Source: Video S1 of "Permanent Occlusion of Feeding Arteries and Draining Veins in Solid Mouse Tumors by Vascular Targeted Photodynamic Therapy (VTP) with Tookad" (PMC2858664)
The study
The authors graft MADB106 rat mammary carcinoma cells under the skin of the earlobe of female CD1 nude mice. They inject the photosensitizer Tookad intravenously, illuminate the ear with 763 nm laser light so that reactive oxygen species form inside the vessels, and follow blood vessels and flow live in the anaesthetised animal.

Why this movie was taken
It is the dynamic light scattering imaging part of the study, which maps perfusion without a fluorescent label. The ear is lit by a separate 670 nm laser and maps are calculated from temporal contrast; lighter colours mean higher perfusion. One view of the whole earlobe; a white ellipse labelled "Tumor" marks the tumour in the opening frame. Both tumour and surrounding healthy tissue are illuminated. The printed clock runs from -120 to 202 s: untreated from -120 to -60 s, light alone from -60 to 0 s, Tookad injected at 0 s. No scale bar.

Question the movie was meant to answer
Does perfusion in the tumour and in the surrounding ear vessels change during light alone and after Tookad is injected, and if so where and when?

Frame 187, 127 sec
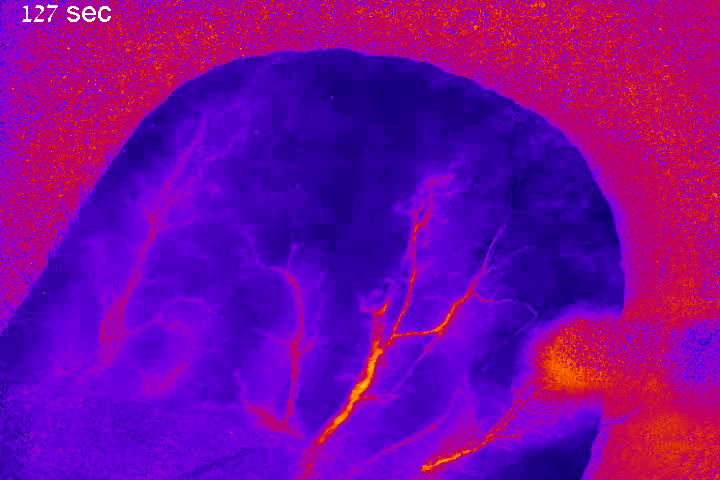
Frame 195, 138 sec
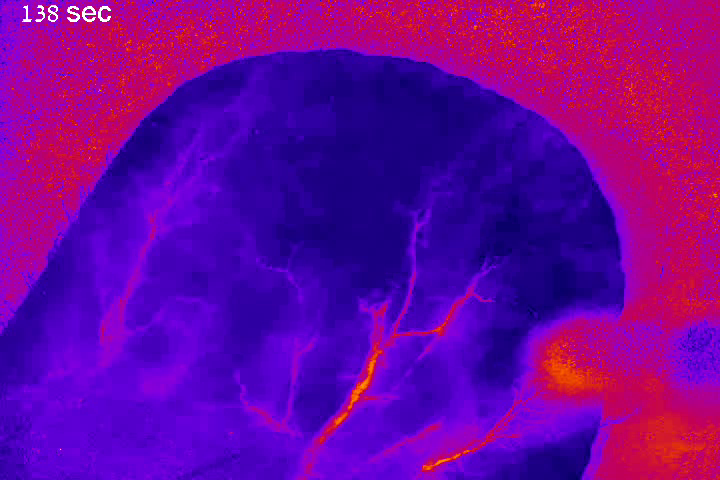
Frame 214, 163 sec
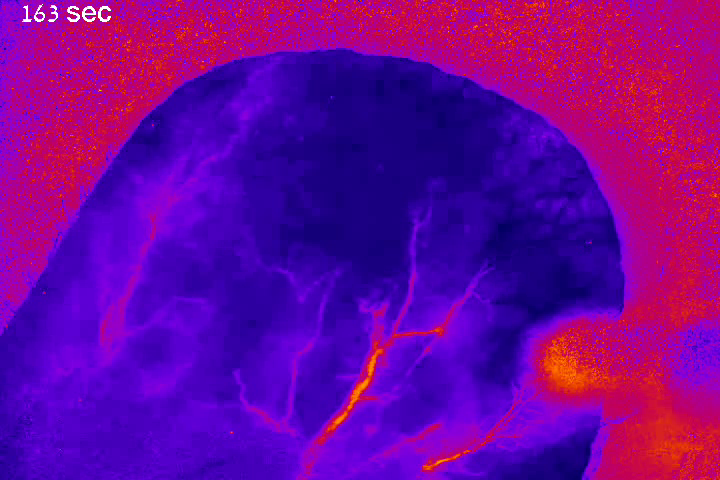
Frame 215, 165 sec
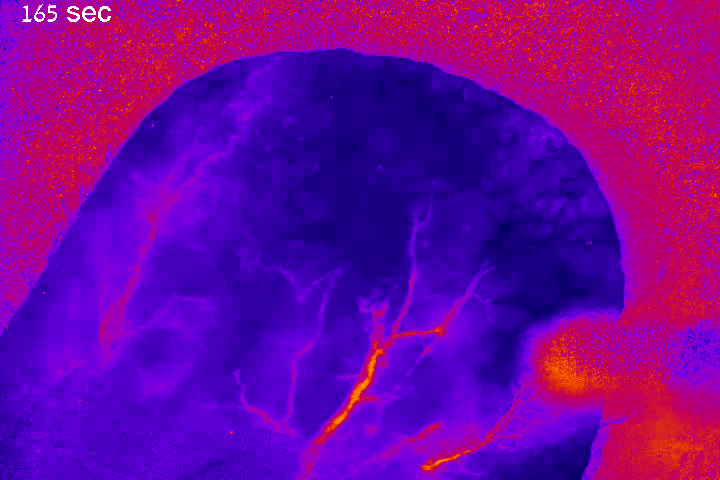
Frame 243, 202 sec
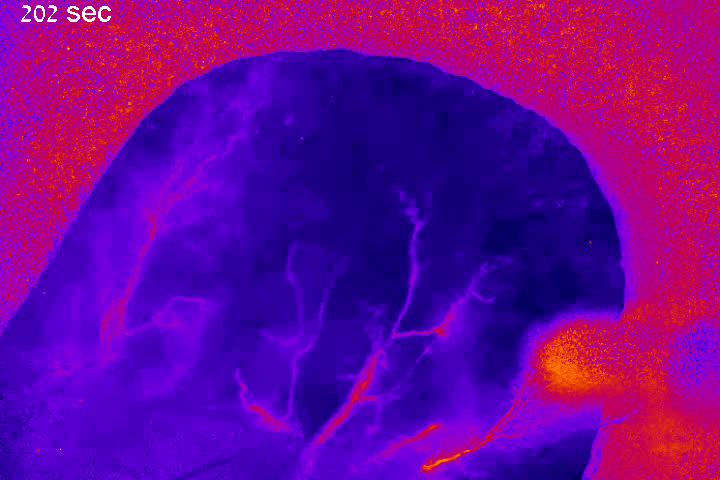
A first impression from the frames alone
A silenced tumour branch regains flow along its outer half within seconds. Seen: the branch is cut back to its inner half by 183 s and is still short at 193 s, yet by 202 s it is continuous again to a small end tuft, while the diffuse bed stays empty. Known: VTP is thought to work by combined constriction and thrombosis. Inference: at this stage closure may still be reversible spasm or a loose plug that shifts. This raises the question of when shutdown becomes permanent and whether intermittent reopening precedes it.

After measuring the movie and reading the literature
Two tumour branches relight as trunk dims
In one treated mouse, about three minutes into a vessel-closing light treatment, the outer parts of two neighbouring tumour-side vessel branches lost nearly all their flow signal for roughly 10-20 seconds and then regained it within about 8 seconds, while the trunk they share lost over a third of its own signal.

After Tookad and light this ear loses its tumour bed first and its feeding and draining vessels later. The reader noticed that one of the last tumour branches, already short, became long again at the end. What cannot be tested comes first: the movie has no flow direction, does not separate artery from vein, and stops during the event, so the cause is open.

The return itself is seen. The outer tumour branch stood about 25 units above its flanks at 151 s, about 1 at 179-191 s, and 25-27 by 199-202 s. Flanking tissue darkened, the ear did not move, and 64 shifted paths changed by at most 2 units. A compression test says a fifth of the final contrast should have survived in the gap. The blunt end, however, sits on a compression block edge, so the branch was very dim rather than demonstrably empty. It recovered only to a level already halved.

Of seven measured segments, two show such a gap and return: this one and the outer part of the neighbouring right branch, more weakly (1.5 to 13.6). The inner halves stayed lit, and the shared trunk fell by 38% (map). This is hard to explain by one plug clearing from one branch. It fits a temporary redistribution, or reversal, of flow in a tree that is still patent (about 50%); relaxing spasm remains a serious rival (about 25%). Against my preference, trunk and branch are opposed only in the last nine frames; before that they fall together, and over f193-243 they are uncorrelated. The trunk may simply be failing on its own.

The paper supplies the context. Labelled red cells show that after arrest at about one minute, arterial flow returns in irregular spikes for 5-6 min, mirrored in the vein, and recovers if light stops at 5 min. The reader's general inference, closure still reversible at this stage, agrees with that; its choice of spasm or loose plug is not established. None of the four other movies opened repeats the event. S3 is cut over the relevant interval, S4 is ambiguous, S5 shows clots accumulating at about 200 s rather than proven flow, and S2 was not analysed.

Left as new is one local event. Fig. 1B ends at 180 s, inside the gap, and the movie legend reports no tumour-zone perfusion near 200 s, when two outer branches are lit again. This is a modest caution about snapshots, in one animal, for a phenomenon that the authors already measured by another method.

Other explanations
1. Relaxing spasm (about 25%). FOR: constriction and recovery after early light-off are reported; the S3 vein re-widens; gradual decline and graded return fit tone. AGAINST: two branches must relax together; untested, because wall diameter is not readable in DLSI.
2. A loose plug that shifts (about 15%). FOR: clots form at bifurcations and aggregates change at about 200 s in S5/Fig. 6. AGAINST: the inner halves stayed lit, so a plug at the fork does not explain the gap, and two distal plugs would have to clear together. S5 spots were mostly stationary, which does not support shifting.
3. Compression, contrast or motion artefact for the regain itself (about 6%). AGAINST: null paths, zero shift, falling flanks, keyframes. FOR a partial role: block-edge truncation.
4. Illumination/normalisation change (about 4%). FOR: fibre tip dips near f217-226 and rises in f235-243. AGAINST: it had recovered to 103.5-109.8 by f229-235 while both branches were still dark; 22-step correlation -0.06; trunk and tissue move the other way.

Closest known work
Nearest: PMC2858664 (source, opened). Same treatment and model; intermittent arterial flow and venous reversal by labelled cells in other animals. Left as new: only the local DLSI event, two sibling outer branches returning together as the trunk dims. 
Others opened in passages: PMC3356280, fluctuating and declining whole-tumour flow in Photofrin PDT, no vessel-level data; PMC2362794, verteporfin-PDT occlusion by platelet aggregates, no tumour microvessel reperfusion within 1 h, a different vessel class; PMC7019176, reversible constriction of skin vessels over days; PMC5288644, OCT angiography of PDT in mouse ear tumour, nothing on seconds-scale reopening in the passages returned; PMC7116708, word search gave no match.

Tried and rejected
Keyframe refresh as the cause of the regain: rejected, though it exaggerates the cut. Motion: 0.00 px. Tissue-wide rise: flanks fall. Fibre brightness: not predictive. Direction of refill: all positions start within 2-3 frames, unresolved. Trunk opposition as a lasting relation: not supported, r = 0.00 over f193-243. Whole-field gain-pixel counts do not single out this interval (900-4000 px in each 12-frame step, 1965 here). S5 as proof of returning arterial flow: withdrawn, spots mostly stationary and brightening (FA 95th percentile 89 to 252 while off-vessel 103 to 97).

